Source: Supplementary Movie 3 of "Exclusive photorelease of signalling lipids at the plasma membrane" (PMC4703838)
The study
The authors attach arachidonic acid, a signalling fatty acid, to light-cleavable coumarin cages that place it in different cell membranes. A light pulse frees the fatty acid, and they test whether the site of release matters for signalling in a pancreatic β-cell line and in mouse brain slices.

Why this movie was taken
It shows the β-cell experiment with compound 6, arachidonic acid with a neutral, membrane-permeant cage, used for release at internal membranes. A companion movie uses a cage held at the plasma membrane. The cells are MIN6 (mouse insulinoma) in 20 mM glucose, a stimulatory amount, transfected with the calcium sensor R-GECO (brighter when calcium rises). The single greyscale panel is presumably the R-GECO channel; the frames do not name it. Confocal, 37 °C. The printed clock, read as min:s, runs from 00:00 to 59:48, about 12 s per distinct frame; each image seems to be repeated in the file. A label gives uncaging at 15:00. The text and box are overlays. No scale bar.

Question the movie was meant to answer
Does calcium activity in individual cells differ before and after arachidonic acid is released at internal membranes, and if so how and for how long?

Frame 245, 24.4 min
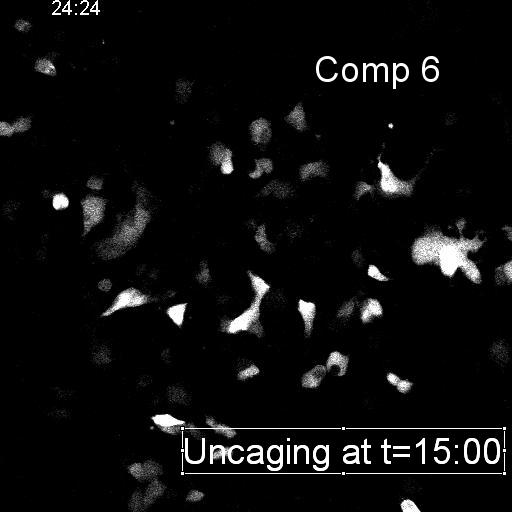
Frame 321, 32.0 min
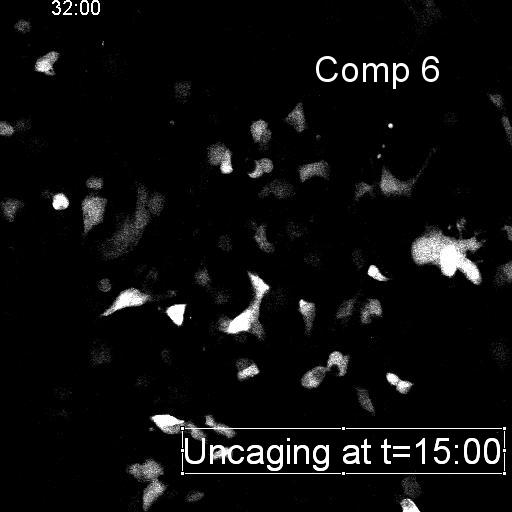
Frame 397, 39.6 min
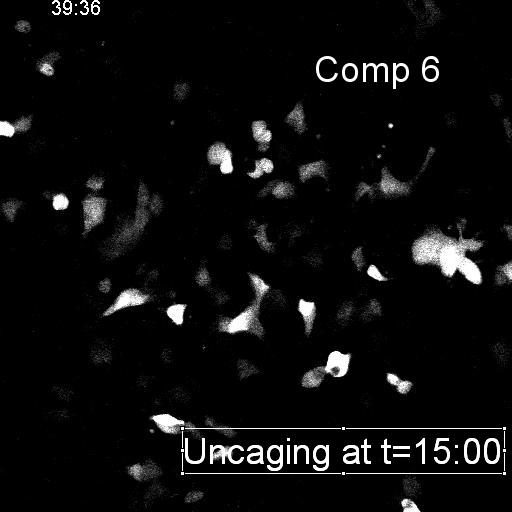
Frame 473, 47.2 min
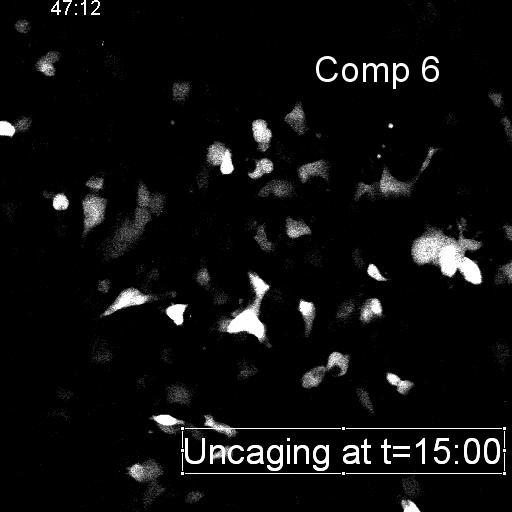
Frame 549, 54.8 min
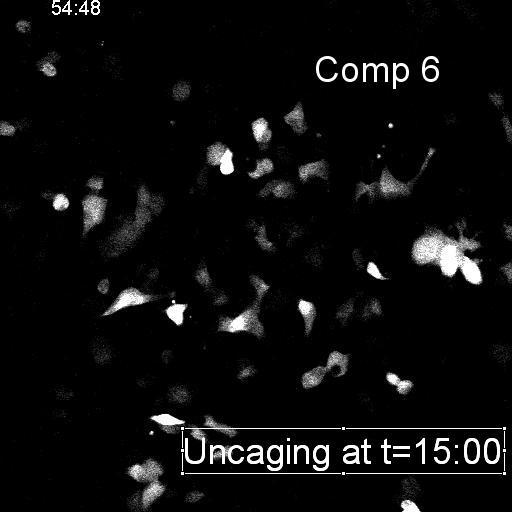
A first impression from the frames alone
Two cells that fired as one separate after release and only partly rejoin. Frames and notes: the structure brightened and dimmed as one at baseline. Afterwards the left body and stalk resume at 19:30 and the right lobe only at 27:48. At 24.4 min the left side is bright and the lobe dim, at 29.0 min the reverse. They overlap often later (46.1, 56.3 min) but not at 54.8 min. Measured correlations in the notes fall from 0.87 to 0.46 and return to about 0.70. Established knowledge: β-cells couple through connexin 36, and arachidonic acid closes gap junctions in several other cell types. Inference: released lipid may uncouple them reversibly; different recovery of excitability is the rival.

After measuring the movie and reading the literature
One neighbouring cell pair wakes separately after release
In one pair of touching insulin-secreting cells that pulsed with calcium almost in step, release of a fatty acid silenced both, one restarted eight minutes before the other, and afterwards they shared long bursts but seldom started them together.

What follows is one pair of cells, and its cause is untested: no conductance, dye transfer or membrane potential was recorded, and no calcium movie without release was available.

β-cells in contact can pass current through connexin36 junctions, and in MIN6 cells calcium synchrony serves as a readout of that coupling (PMC3405138). The first reader proposed that fatty acid released inside the cells parted two such cells.

The observation holds. The central branched structure is two cells: a left body with the upper stalk, and a right lobe. Before release, high-pass correlation between stalk and lobe was 0.90 at zero lag, and 16 of 17 lobe onsets came within 12 s of a stalk onset; against the partly saturated left body it was 11 of 17. The left body was bright without the lobe in 11% of frames, so unity was not complete. After the flash both fell silent. The left cell resumed at 19.5 min and made 16-20 pulses; the lobe stayed flat until 27.8 min. Light spill, drift, repeated frames and saturation do not explain this.

The rejoining is of a different kind. Raw correlation climbs to 0.70, but only 1 of 9 lobe onsets meets a left-body onset and 5 of 9 a stalk onset, neither beyond chance. What returns is nesting: after 38 min the lobe fires only within the left cell's long bursts. Against a purely burst-level return, fast stalk-lobe correlation was again 0.60 in the last 11 min.

Uncoupling is possible but not shown. Recovery times vary across the field, so a more deeply silenced lobe with intact junctions could ignore its neighbour. Against that, an 8-min gap is rare between nearby regions (2 of 15). Of four pairs plotted in this field three lost step and one largely kept it; with release at the plasma membrane about three of six drifted apart. Some synchrony also fell before any flash. Specificity to internal release is therefore not established.

The source paper reports the lull, its transient and permanent forms and diverse single-cell patterns (Fig 3a,e). I found no neighbour analysis in the text passages, Figs 3-4 or the supplement text; supplementary figure pages were not viewed. A 2013 title already ties arachidonic acid to connexin36, though I could not read it. At most this is a new setting for a known kind of action.

Deciding test: junctional conductance or dye recovery between paired cells during the lull, with the silent partner's membrane potential, and long recordings without release.

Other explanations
(a) Reversible gap-junction closure (about 20%). For: abrupt change from locking to no visible transmission; two other pairs in this field, active on both sides, lost step (high-pass r 0.94 to 0.14; 0.89 to -0.05); a paper title links arachidonic acid to connexin36 (reference seen; text unreadable). Against: a calcium trace cannot tell a closed junction from an unresponsive lobe; one of the four plotted pairs, (306,348)-(308,375), kept much of its step (0.87 to 0.53-0.67) and both resumed at 19.4 min; the compound 5 movie has separating pairs too.
(b) Drift of neighbour synchrony with time or with any change of rhythm (about 18%). For: compound 5 pairs 0.91 to 0.15, 0.81 to about 0.33 and 0.81 to 0.09-0.46; in compound 6, 20 ROI pairs chosen in the first half of baseline fell to median r 0.48 in the second half, before any flash. Against: the named pair was stable over both halves (0.90, 0.87) and split at the flash.
(c) Focus, drift, saturation or light spill (under 2%): checks.
(d) Light or cage by-product: the supplement reports no effect of control caged compound 8 on oscillations; synchrony under it is untested here.

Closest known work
Nearest opened: PMC3405138 (opened in passages): MIN6 calcium synchrony reports connexin36-dependent coupling; antisense cells and quinine lower it, glibenclamide raises it; 1040 drugs screened for 24 h. Same cell line and kind of readout; differs in 24-h drug exposure, and no arachidonic acid in the passages returned. What is left as new is only an acute lipid pulse and the timing of loss and partial return, in one pair. PMC4703838 (source, opened in passages): same cells and lull; no pairwise synchrony found. PMC5803492 (opened in passages): long-chain n-alcohols inhibit connexin36 conductance. PMC10008584 (opened in passages): connexin36 pore obstructed by lipids in the closed state; the authors cannot exclude a preparation effect. PMC8899287 (opened in passages): connexin36 and magnesium. PMC6419925 (opened; no match for synchrony or coupling). Not readable: Marandykina et al. 2013, 'Regulation of connexin36 gap junction channels by n-alkanols and arachidonic acid' (PMC3634521), known by title only.

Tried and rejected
Duplicate frames (none). Drift. Light spill. Saturation (unsaturated stalk gives the same split). Field-wide synchrony by distance and pair lists: suggestive, but automatic ROIs split saturated cells and baseline selection adds regression to the mean. Full recoupling as the meaning of the raw r: not supported by onsets, though the high-pass lobe-stalk r of 0.60 at 49-60 min speaks for partial return. Automatic resume times are rough: the 'never' class includes saturated and bystander ROIs, and the stalk is scored at 22.2 min where the trace shows 19.5.

